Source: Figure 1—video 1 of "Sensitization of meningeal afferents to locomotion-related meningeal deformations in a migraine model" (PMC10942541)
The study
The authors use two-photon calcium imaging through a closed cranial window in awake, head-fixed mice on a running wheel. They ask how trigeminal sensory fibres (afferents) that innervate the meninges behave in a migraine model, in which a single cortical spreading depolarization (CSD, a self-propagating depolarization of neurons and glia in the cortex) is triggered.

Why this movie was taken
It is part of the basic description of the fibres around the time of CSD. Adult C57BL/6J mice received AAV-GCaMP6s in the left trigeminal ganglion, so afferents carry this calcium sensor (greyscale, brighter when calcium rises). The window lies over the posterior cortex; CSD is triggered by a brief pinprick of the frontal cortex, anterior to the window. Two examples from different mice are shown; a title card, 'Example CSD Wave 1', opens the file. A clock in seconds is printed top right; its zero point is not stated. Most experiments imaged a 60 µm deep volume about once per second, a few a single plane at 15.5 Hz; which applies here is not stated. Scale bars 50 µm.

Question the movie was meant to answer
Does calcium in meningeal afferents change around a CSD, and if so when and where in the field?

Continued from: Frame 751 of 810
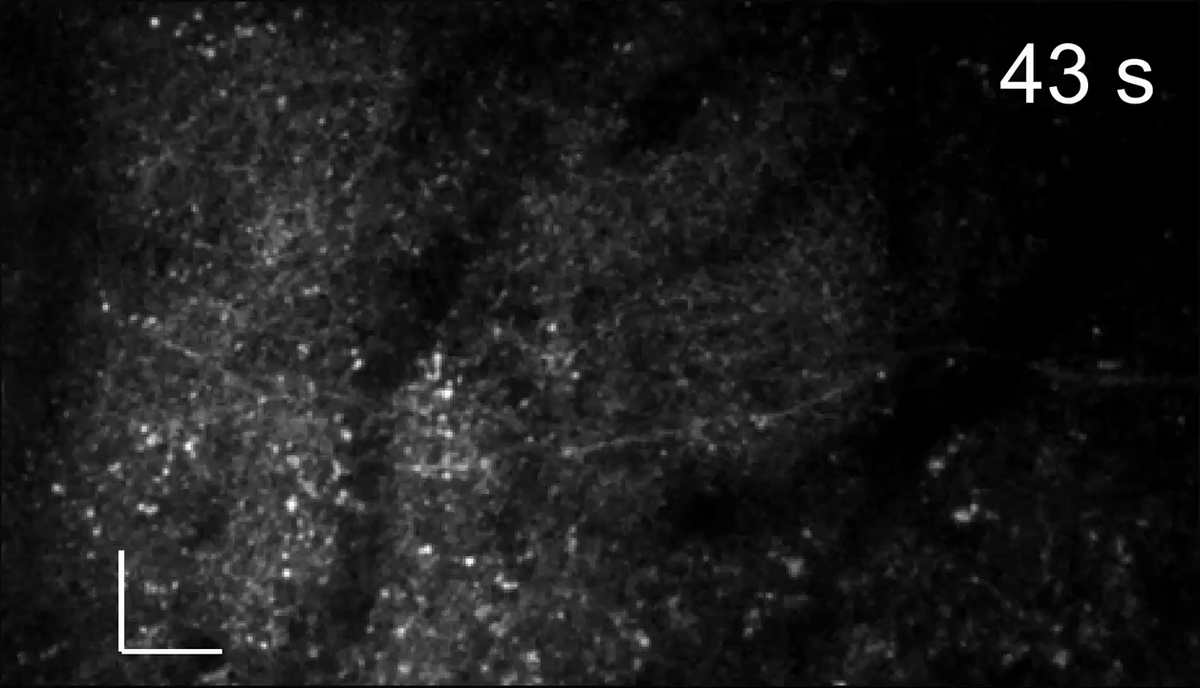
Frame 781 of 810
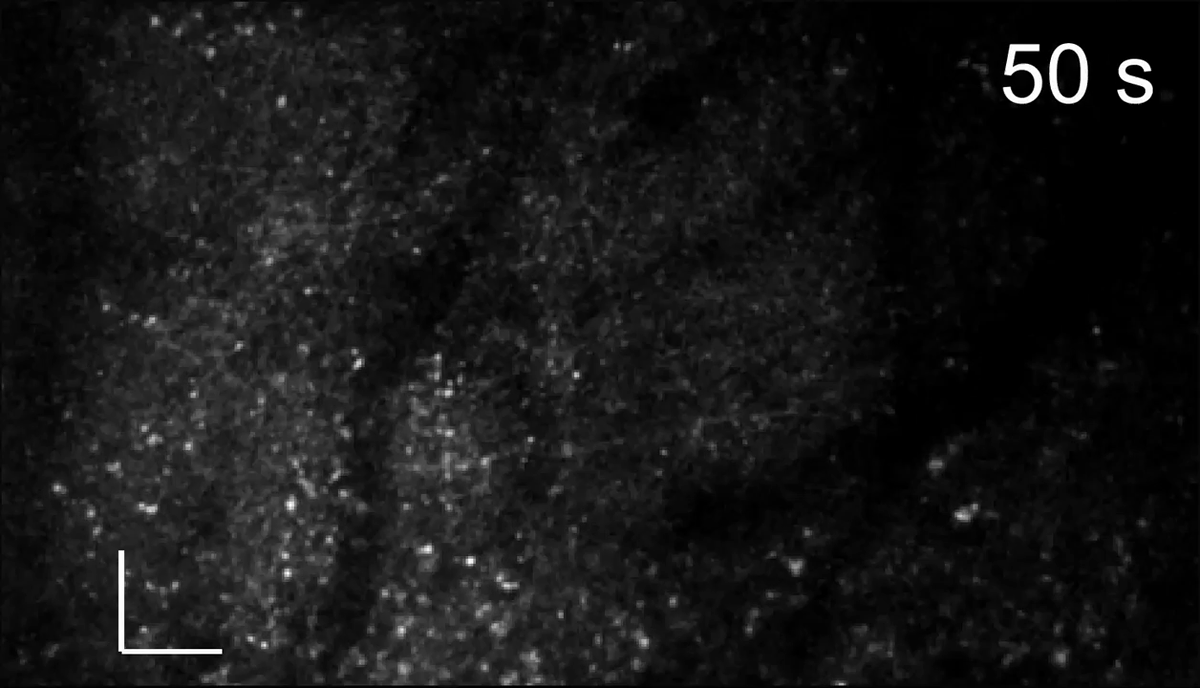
The second mouse's afferents are now almost back to their dim pre-wave state, as calcium extrusion probably finishes clearing what entered during the wave. The curved axon's middle stretch shortens to a faint line by 46-48 s and is barely a few weak segments at 50 s, and its paired far stretch is lost too. The first long axon can no longer be followed by 48-50 s. Faintly traceable signal therefore lasted roughly 45 s in the first axon and about 40 s in the curved one, longer than I estimated at 43 s and than the 24-28 s in the first mouse's long axon. Slower clearance, longer entry or simply more sensor could explain that.

The central cluster of points and the small V-shaped group across the dark band also weaken by 50 s. Both had brightened as the wave passed and are only now coming back toward their pre-wave level, so they probably include varicosities that took up calcium and are losing it; a small local focus shift need not be involved. No axon relights.

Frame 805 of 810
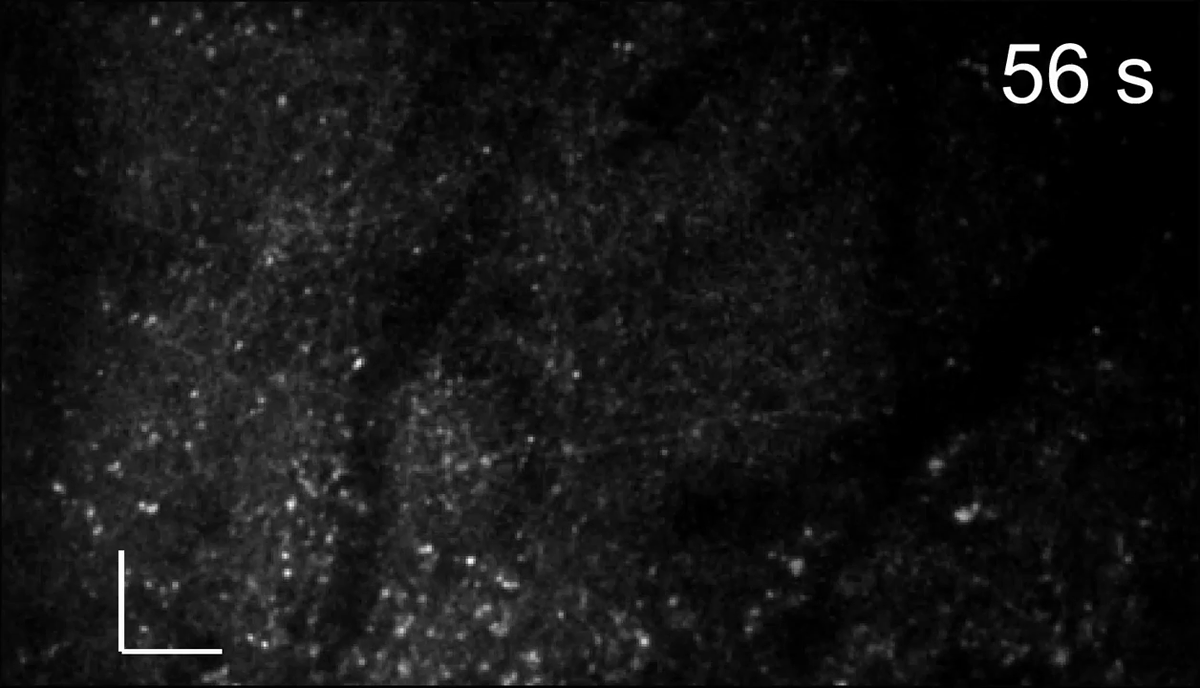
The second mouse's afferents have settled to their dim pre-wave state, and no second front or strong relighting appears by 56 s. The remaining haze weakens until it matches its level before the wave, consistent with the last calcium being extruded from fine axons, and the cluster and V-shaped group return to their resting brightness. One thin line from mid-field toward the far side is patchy from 50 to 54 s but can be followed faintly for roughly 150 µm at 56 s. Its first part follows the curved axon's near stretch, which keeps about 6% of its peak signal; beyond that it runs straight on where the curved axon bends away, so a neighbouring fibre probably continues it.

This is unlikely to be renewed firing, since the line is barely above noise and does not brighten; it is more likely the end of a slow recovery, or a fibre sharpened by a slight focus shift.

Across both mice, calcium rose in sequence at CSD-like speed, then fell over tens of seconds in an order that varied between fibres. This favours a local trigger moving with CSD, but does not identify it or exclude conducted spikes or later activity.

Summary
Trigeminal axons in the meninges lie outside the cortex, so a CSD must reach them through an intermediary: potassium and other mediators, deformation, or conducted spikes. Membrane depolarization or open sensory channels can admit calcium, which GCaMP6s reports.

In both mice the axons were dim ten seconds before the clock's zero. In the first, calcium rose at one edge from 0 s and reached the far edge at about 7 s (about 5 mm/min). In the second, it reached the far edge at about 9 s (about 4 mm/min), though one long axon there was fully bright only by 10-12 s. Both speeds match CSD in mouse cortex (about 4 mm/min [PMC8047013]), and some axons lit progressively along their length, favouring a local, moving trigger.

Calcium then fell over tens of seconds, presumably as extrusion overtook entry. The first mouse's long axon stayed raised for about 24-28 s; two axons in the second stayed clearly raised for about 30-40 s, with faint traces later. In the second mouse a dark, vessel-like band also filled in behind the front and reopened at 12-15 s. No second wave appeared by 48 s and 56 s.

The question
Yes: afferent calcium rises around a CSD. The rise starts near 0 s, enters from one side, sweeps the field within about 7-10 s and recovers over tens of seconds, unevenly between fibres. The movie answers when and where clearly for these two fields. Frames 137, 145 and 249 show it in the first mouse, with recovery by 459-501; frames 587-655 show it in the second, with recovery by 781-805.

The link to CSD is only partly shown, because the cortical wave is not recorded, zero is undefined and no control is included. The mediator, spiking, later activity and how typical two examples are remain unanswered. Recordings in rats do show some dural afferents firing during CSD and others firing for long afterwards [PMC9065921].

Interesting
1. Single axons filled with calcium stretch by stretch, in order, in both mice. A trigger acting beneath each stretch could do this without fast conduction. Confidence is moderate: in the second mouse one long axon lit out of strict order, 1-3 s after the fine glow around it, perhaps because it lies farther from the cortex. Image axons at known depths and cortical potassium or glutamate together at high speed, with and without local sodium-channel block.

2. Neighbouring axons recovered at different times. In the first mouse recovery broadly followed recruitment; in the second, entry and far sides were both about half recovered at 29 s although recruited some 8 s apart. Fibre types may differ in entry, firing or extrusion. Differing durations are fairly certain, the cause is not, since sensor level and focus affect visibility. Use a ratiometric sensor, then identify fibres by conduction speed or markers.

3. A dark branching band, present before the wave in the second mouse, nearly matched its surroundings at 8-12 s, then reopened within about 3 s while neighbouring tissue hardly dimmed. A vessel narrowing and widening again would fit, since pial constriction and meningeal deformation accompany CSD in mice [PMC13171100], and could deform or shadow axons. Confidence is fairly good in the change, low in its cause: tissue shifting over the band could look alike. Label plasma and measure vessel diameter, tissue displacement and axon calcium together.

